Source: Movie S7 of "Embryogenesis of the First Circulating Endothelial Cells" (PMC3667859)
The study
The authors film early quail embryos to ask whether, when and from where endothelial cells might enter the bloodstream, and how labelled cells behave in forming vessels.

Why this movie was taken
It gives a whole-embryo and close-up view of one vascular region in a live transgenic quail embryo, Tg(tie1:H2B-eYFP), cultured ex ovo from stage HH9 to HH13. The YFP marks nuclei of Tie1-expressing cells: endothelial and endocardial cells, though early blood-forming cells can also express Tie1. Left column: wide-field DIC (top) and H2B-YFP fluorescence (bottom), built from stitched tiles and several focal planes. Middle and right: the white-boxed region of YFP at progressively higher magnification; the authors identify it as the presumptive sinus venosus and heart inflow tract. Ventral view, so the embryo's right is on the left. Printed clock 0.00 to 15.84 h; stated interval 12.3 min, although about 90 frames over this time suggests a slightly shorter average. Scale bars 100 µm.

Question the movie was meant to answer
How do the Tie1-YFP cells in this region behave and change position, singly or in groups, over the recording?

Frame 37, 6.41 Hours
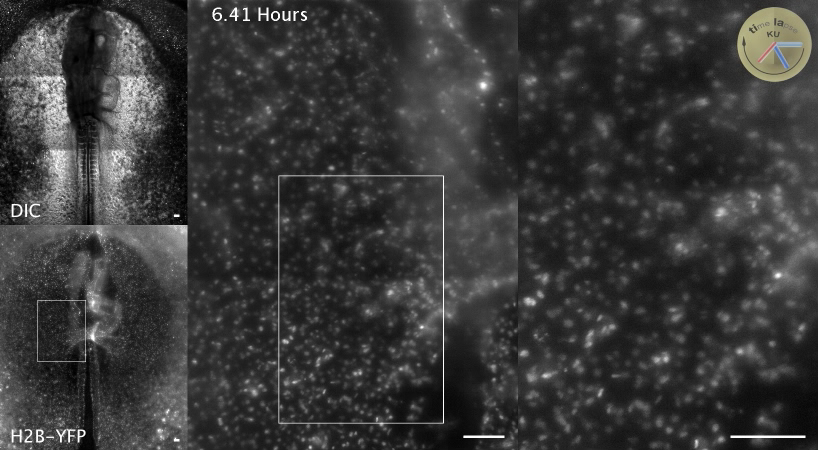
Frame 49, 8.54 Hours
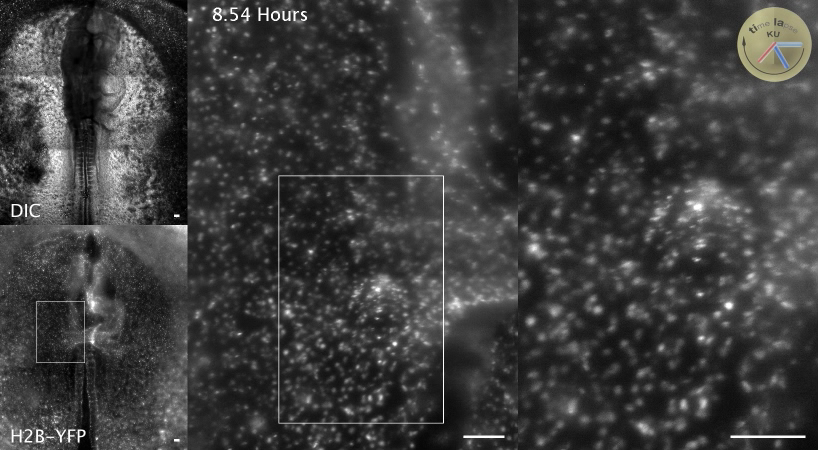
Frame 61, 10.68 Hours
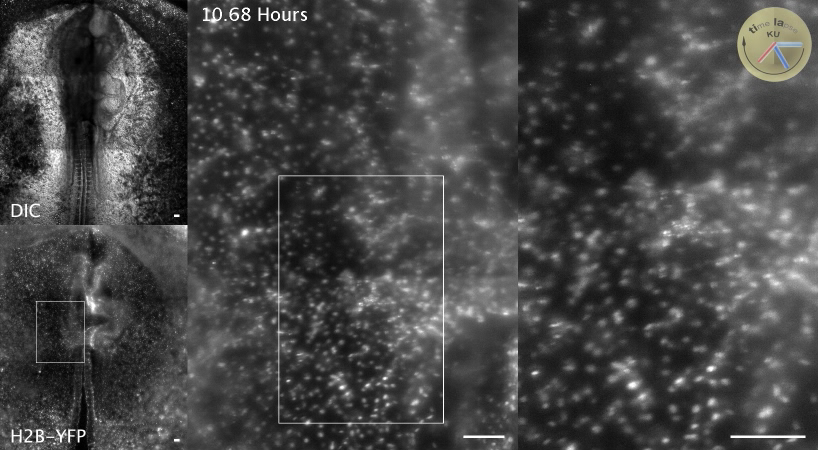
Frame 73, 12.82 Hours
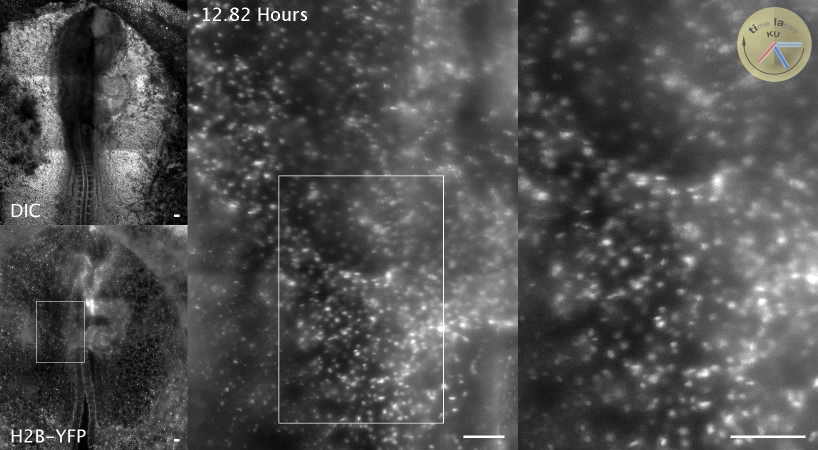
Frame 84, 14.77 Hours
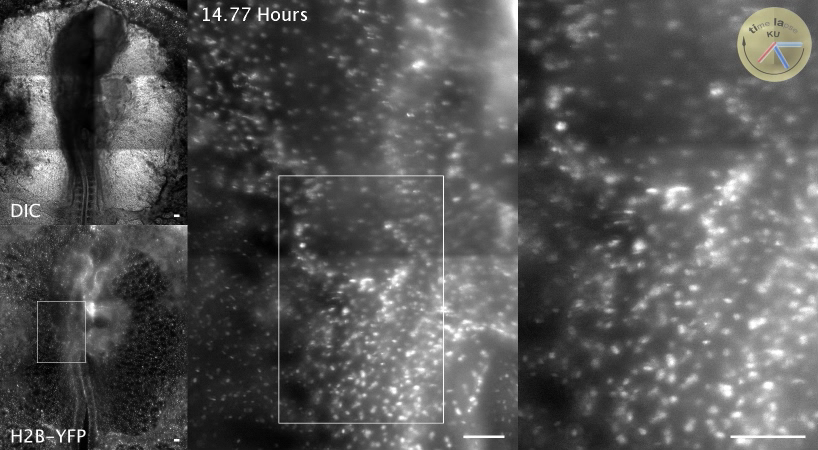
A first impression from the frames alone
A compact Tie1 cluster at the inflow breaks up within about 1.5-2 h, just when the wall seems to start pulsing. Frames show a bright, dense group of nuclei and fine dashes at 9.79 h. It thins through 10.3-10.9 h, and by about 11.2-11.75 h only a bright focus and scattered nuclei remain. Inference: the cells may spread into the wall, leave the focal planes, or detach into the new inflow. Detachment is the event the study looks for, and this site and time are plausible for it. No cell is seen leaving, and sampling near 11 min would miss fast transit.

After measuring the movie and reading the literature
Clumps of vessel cells disperse beside forming heart
In one quail embryo, three bright clumps of blood-vessel-lineage cells at the entrance to the forming heart fade from view within about two hours, as the paper already describes, but nobody can see where their cells go.

At the venous entrance of the forming quail heart, vessel-lining cells are building a wall while some may be washed into the blood. The first reader saw a Tie1 cluster there break up between 9.8 and 11.7 h and suggested detachment. No cell is seen leaving, and position in the lumen, flow and entry into circulation cannot be tested in this movie.

In this one embryo the cluster is three clumps, not one. All three fade from their places by frame 65. One was followed: it comes in from the side, moving 107 µm relative to nearby tissue over frames 53-58, stalls for about an hour, moving only 16 µm, and is gone between frames 64 and 65. Its links were made by eye. At its loss the tissue to left and right stays sharp, and it does not return after refocus, so for this clump blur alone is a poor explanation. The other two are less secure, and one lies near a tile join.

The pattern of nuclei here is less persistent than in both neighbouring controls in 16 of 25 frame pairs from frame 40 to 64, in 0 of 9 before and 6 of 23 after. The reshuffling thus begins near 7 h. A coincidence with pulsing at 9.8 h is not supported, and my measures of beating found no onset.

Several results speak against simple departure. Mean fluorescence in the box is nearly unchanged, and spot counts fall only within noise. The wider core loses sharpness through frames 61-65, and bright cells reappear at frame 67 after a field-wide step. The 'remaining focus' is probably a separate object visible beforehand.

I favour clumps that collect, stall and are carried on (about 0.6). Focus and tiling as the main cause (0.2) and settling into the wall (0.2) remain; labelled angioblasts do enter the chick heart by this route and join its lining.

The source paper already says this of the same movie: cells emerge from the forming sinus venosus at about 9-12 h, and clusters are swept in, tumble and become trapped. Its Figures 3 and 6 show related losses elsewhere. Dispersal or loss is visible in Movies S3 and S9, not at this site; S2 was not decidable. What is left as new is small: one clump's path and the caution about focus and tiles. Fast imaging of unprojected planes with photoconversion would decide where the cells go.

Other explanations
1. Focus, plane selection and tile join as main cause (0.2; a certain contributor). For: frame 61-65 core trough, field-wide step at 65-66, bright cells at 67, join beside clump A. Against: for B, same-row controls stay sharp and B does not return on refocus. For A and C this is not excluded.
2. Cells spread into wall or endocardium, number conserved (0.2). For: box fluorescence and spot count nearly conserved; labelled angioblasts enter the chick heart by the inflow and join endocardium. Against: B's steps relative to tissue are 0.030-0.078 µm/s in frames 53-57, above the 0.01 µm/s the paper gives for endothelial motility; but links are by eye, and B's stalled steps are within jitter of that speed. Carriage followed by settling in the wall is also compatible.
3. Erythroid precursors instead of endothelium: compatible with the motion; the paper finds low-YFP circulating cells benzidine positive; untestable here.
4. Bleaching: unlikely, intensity rises overall.

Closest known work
Nearest: PMC3667859 (opened): same movie, site, time window and reading; left as new are only the clump path, local persistence comparison and the focus/tile caution. PMC5400512 (passages opened): chick haemogenic angioblasts enter the heart through the inflow and join endocardium; migration, not clump break-up. PMC2939056 (passages opened): same quail line, sinus venosus assembled from single cells and small segments; no shedding in the passages read. PMC3195083 (passages opened): circulating endothelial cell origin by chimeras; no live inflow event in the passages read.

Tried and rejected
Elongated-dash fraction as a sign of pulsing: 0.05-0.19, no clean onset. DIC frame difference over the heart: no step. Autocorrelation side peaks for repeated z exposures: pinned at the minimum radius. Spot counts: noisy, dashes inflate them. Gradient seam finder: unstable; median step test settles near y 179 only in frames 64-72. S3 tail-bud pixel count: includes the drawn circle, so only the images are used. Raw speed of B replaced by the tissue-subtracted one (then 36).

